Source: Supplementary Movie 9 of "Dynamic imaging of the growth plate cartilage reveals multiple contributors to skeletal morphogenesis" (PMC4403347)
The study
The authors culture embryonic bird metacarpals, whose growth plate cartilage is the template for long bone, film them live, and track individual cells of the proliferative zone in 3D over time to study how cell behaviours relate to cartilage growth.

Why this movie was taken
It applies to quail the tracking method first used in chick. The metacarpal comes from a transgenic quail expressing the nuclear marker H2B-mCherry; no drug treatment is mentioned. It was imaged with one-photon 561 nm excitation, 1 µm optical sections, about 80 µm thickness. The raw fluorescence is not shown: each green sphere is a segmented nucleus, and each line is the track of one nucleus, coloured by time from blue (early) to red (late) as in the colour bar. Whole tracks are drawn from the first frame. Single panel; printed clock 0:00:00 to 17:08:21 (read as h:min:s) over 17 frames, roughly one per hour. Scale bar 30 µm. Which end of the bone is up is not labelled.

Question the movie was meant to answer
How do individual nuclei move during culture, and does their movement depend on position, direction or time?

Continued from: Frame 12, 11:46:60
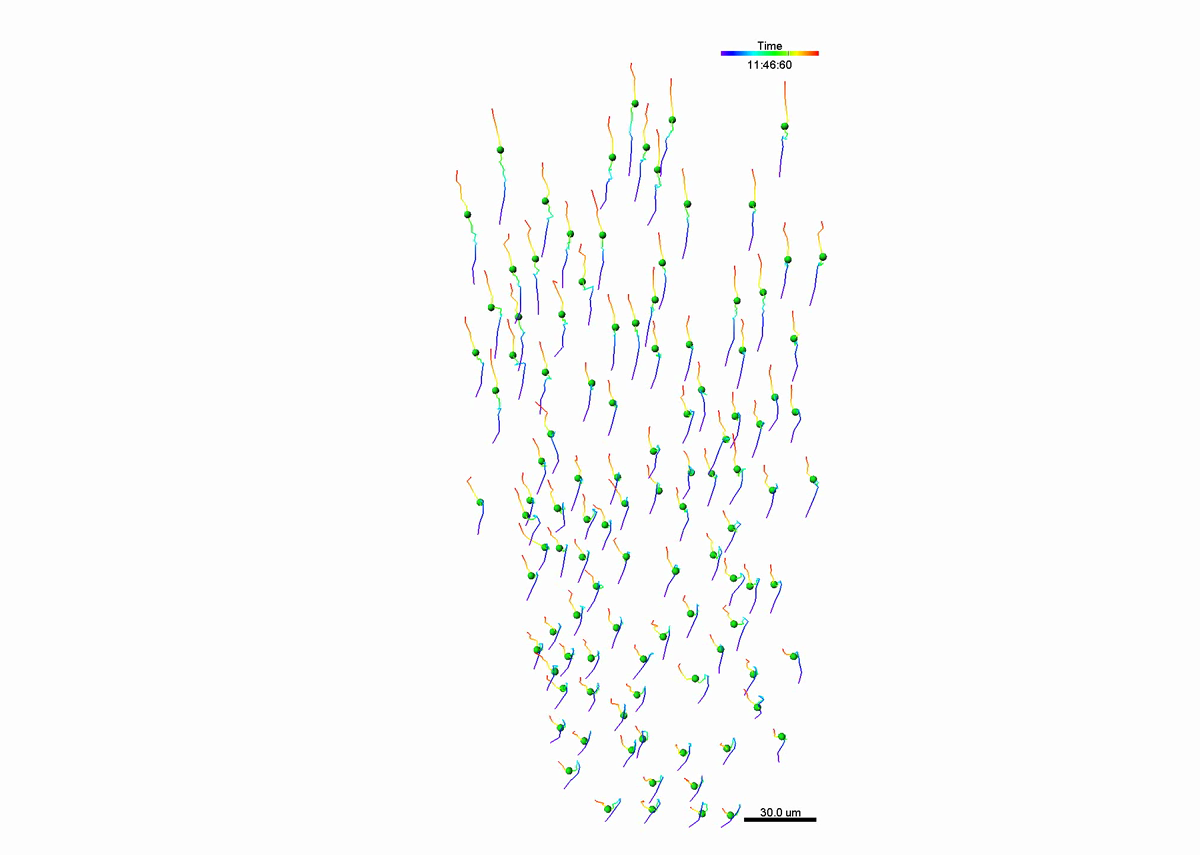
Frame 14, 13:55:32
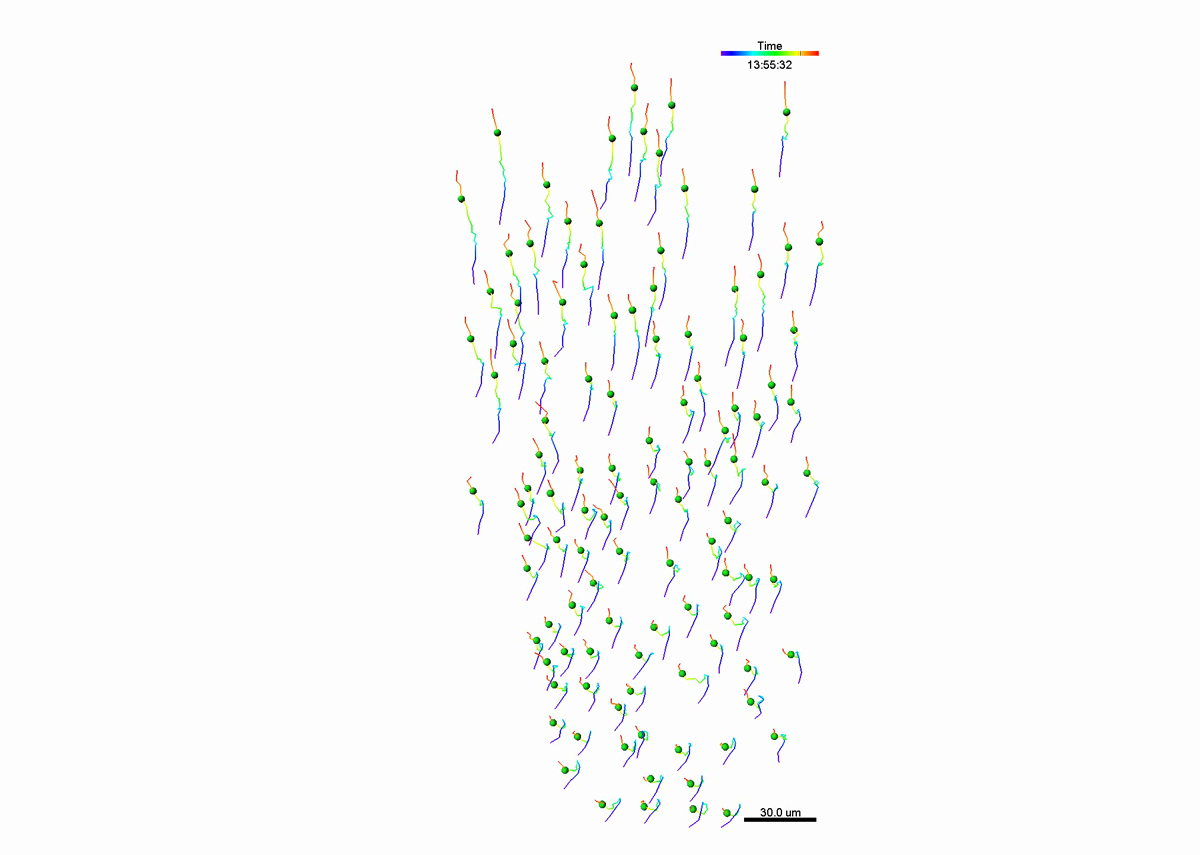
The cartilage is elongating somewhat faster. Over two hours, nuclei at the leading end advance about 6–7 µm, mid-field ones 3–5 µm and trailing ones only 0.5–2 µm, so the ends separate by 5–6 µm, about 0.9% per hour, or 26–27 µm (nearly 10%) since the start. With almost no nuclei slipping back, some shared motion has returned, but only the difference counts as stretching. The trailing third, which lagged in the previous two hours, now stretches as fast as the leading third, so no zone stands out as the main site of expansion. Matrix deposition or cell enlargement could drive this; nuclear tracks cannot separate them.

The two flanks of the leading end now advance almost equally, about 6.5 versus 6 µm. The sideways shift now reaches mid-field, at roughly 1.5–2 µm, while leading nuclei mostly lack it, consistent with continued slight rotation or bending. Two nuclei clearly exceed it: one near one flank behind mid-field moves 7 µm sideways over both hours, and a trailing one 5–6 µm. Local rearrangement is plausible, but unlike the earlier jumps neither matches a division in the companion movie, and linking errors remain possible.

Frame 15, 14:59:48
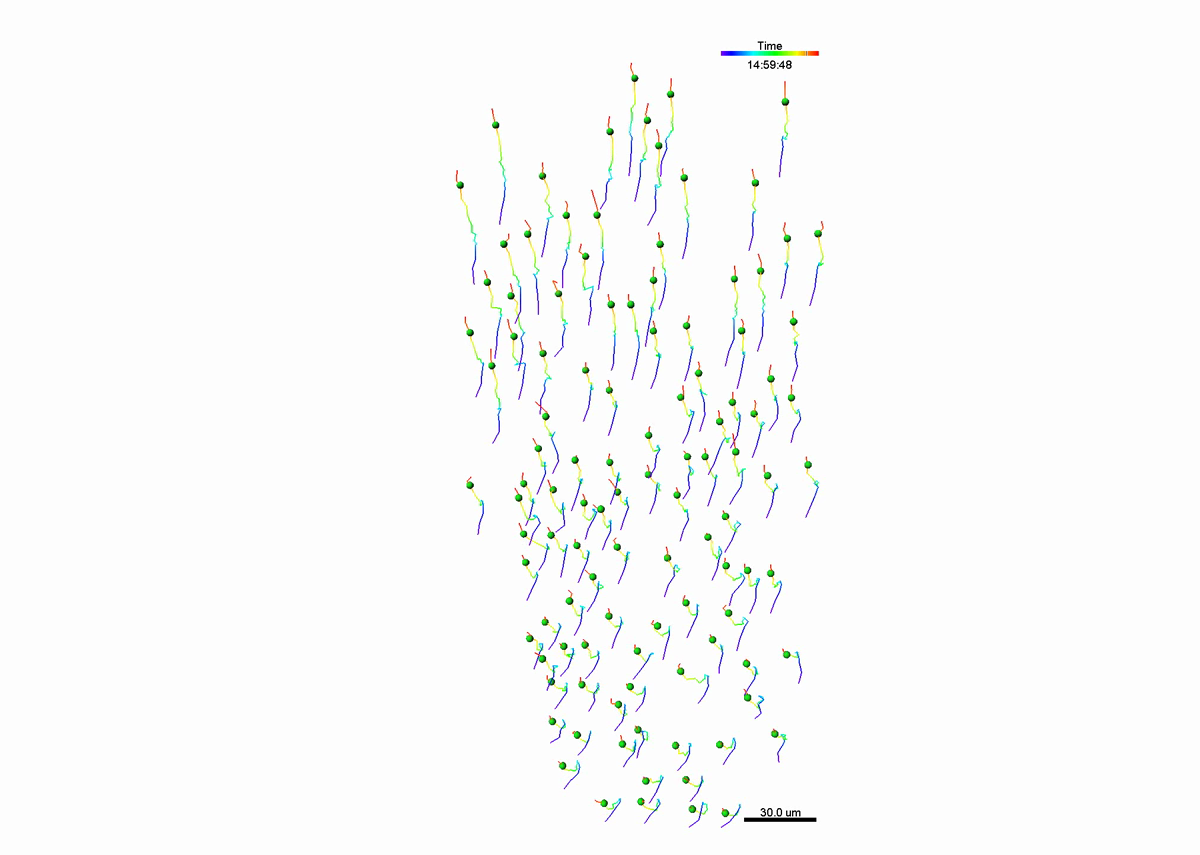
The cartilage keeps elongating, and the expansion still looks spread fairly evenly along its length. In this single hour, nuclei advance on average about 3.5–4 µm at the leading end, 2.5 µm at mid-field and 1 µm at the trailing end, where several do not advance at all. The ends thus separate by about 3 µm, around 1% per hour, bringing the total to about 30 µm (roughly 11%). Because the steps decline smoothly, no single zone is needed to drive the lengthening. A smooth gradient fits many chondrocytes each contributing a little matrix or volume.

The two flanks again advance almost equally, so the earlier asymmetry may have been temporary bending. Trailing nuclei still shift about 1 µm sideways. The trailing nucleus with the longest sideways path has nearly settled and has not returned, consistent with a lasting local displacement. Side-by-side steps still vary by 1–3 µm, but neighbourhoods stay intact, favouring carriage by the tissue over independent migration.

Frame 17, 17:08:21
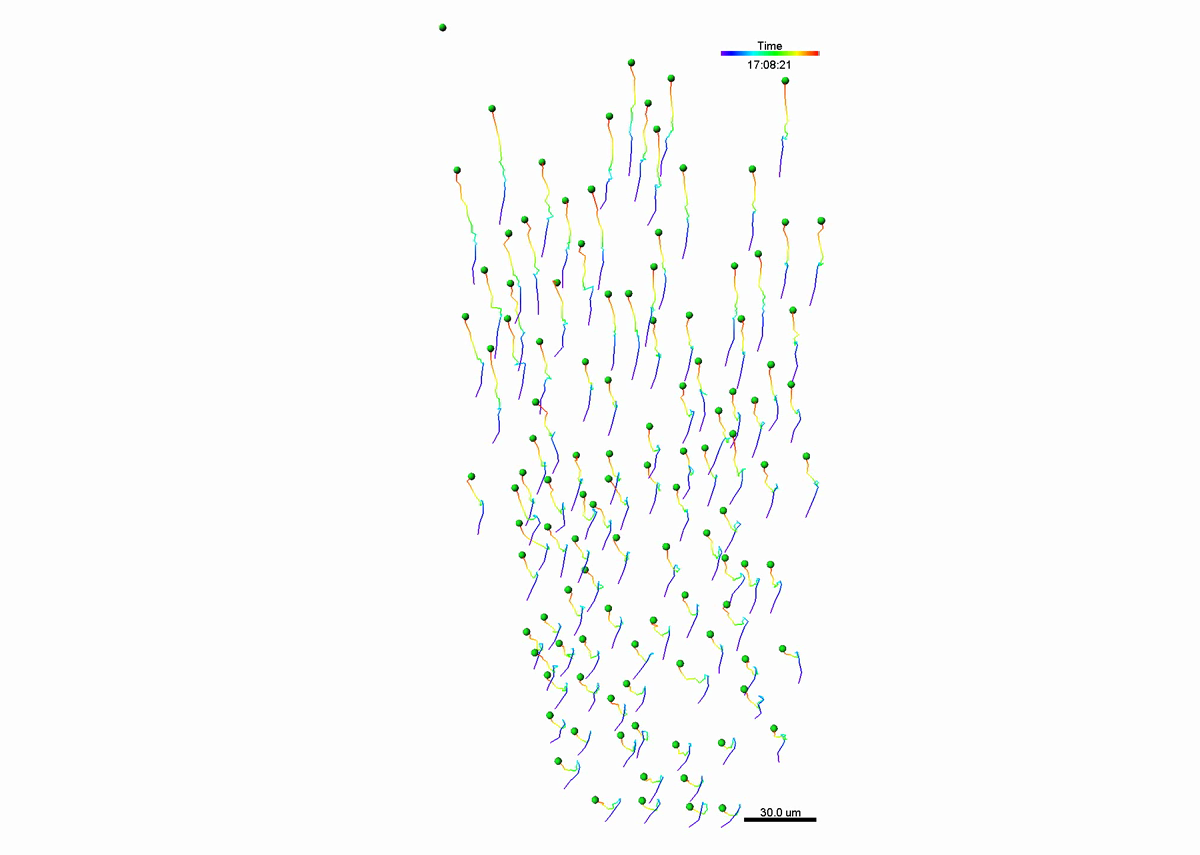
The cartilage keeps elongating to the end. Over the last two hours, nuclei advance about 6–7 µm at the leading end, about 4 µm at mid-field and 1–3 µm at the trailing end, separating the ends by another 5 µm, about 0.9% per hour. The total is roughly 36 µm, near 13%. Outermost leading nuclei have also moved about 5–12 µm apart across the width since the start, hinting at slight widening there.

Position therefore sets how far a nucleus travels, and movement is mainly axial. The early burst and pause were mostly shared movement of the whole explant, but stretching itself also fell from about 1.1% per hour to almost nothing near five hours before recovering to about 0.9%. Over the whole culture every third of the field stretched by a similar amount, so distributed matrix deposition or cell enlargement probably drives it.

In the final hour, a few nuclei jump roughly 5–8 µm while neighbours move less. Rearrangement or division-linked repositioning is plausible, but linking errors remain possible. One isolated nucleus appears without a track, so neither its origin nor its movement can be read.

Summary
Chondrocytes in the growth plate sit in matrix they secrete, so their nuclei are mostly carried by the expanding cartilage. H2B-mCherry tracks show the motion of this tissue, but not cell volume or matrix; divisions appear only as unexplained sideways jumps.

During the first 3 h the whole field moved along the axis, leading nuclei by about 15 µm and trailing ones by 9–10 µm. Most of this was shared motion. In the companion fluorescence movie, debris beside the bone stays in place, so the explant itself slid or was pushed by cartilage outside the view. The shared motion faded by 5 h and had stopped or slightly reversed by 7.5 h. Stretching also nearly paused around 5 h, then became plain: around 9.6 h leading nuclei advanced while trailing ones slipped back. From 7.5 h on, the tissue stretched at roughly 0.8–1% per hour.

By 17 h most nuclei nearest the leading end had travelled 40–48 µm and the most trailing ones 8–13 µm. Tissue spanning about 270 µm had therefore lengthened by some 36 µm, or 13%. About nine in ten neighbour pairs persisted and no long columns visibly formed. Matrix deposition, cell enlargement, division and rearrangement could all contribute, and nuclei alone cannot apportion them.

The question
The movie largely answers this for one explant. Position clearly matters: comparing 0:00 with 17:08, net axial displacement falls from 40–48 µm for most nuclei nearest the leading end, through about 22–24 µm at mid-field, to 8–13 µm at the trailing end. Each third of the field stretched by a similar fraction, so distance along the axis explains most of the difference. Direction matters too: net motion is mainly axial, and the sideways swing of trailing nuclei by 3:12 is undone by 13:55, suggesting rotation or bending. Time matters: stretching slowed from about 1.1% per hour to almost nothing near 5 h, averaged about 0.5% before 7:29 and rose to about 0.9% afterwards. The companion view shows the leading end facing the wide, densely packed part of the bone, probably the resting zone; fetal mouse ulna behaves similarly, with displacement growing with distance from the shaft (PMC6037772). A single explant and uncorrected shared motion still prevent measuring independent migration.

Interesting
1. Widening is graded. Outermost leading nuclei separate by about 5–12 µm (roughly 6%), mid-field ones by about 3%, and trailing ones not measurably. Expansion may be less directional toward the leading end. Confidence is low to moderate, since few nuclei define each edge. Mapping 3D strain alongside zone markers and cell volume would test it.

2. Some apparent neighbours part. Near the boundary of the leading third, two nuclei travel about 41 µm and others beside them about 29 µm, which qualifies the view of intact neighbourhoods. Local shear or rearrangement could do this, but they may lie at different depths in this projection. The difference is clear; its cause is uncertain. Depth-resolved tracks with a membrane label would decide.

3. Three nuclei toward one flank made lasting sideways shifts of about 4 µm between about 4 and 12 h. All three match nuclei that split in the companion movie of dividing cells at those times, with daughters about 7 µm apart, two pairs lying mainly across the axis and one oblique. Confidence is high that these are mitoses. In chick, sisters divide across the axis and then may pivot into a column (PMC5634781); following both daughters for longer would show whether these quail sisters do so.

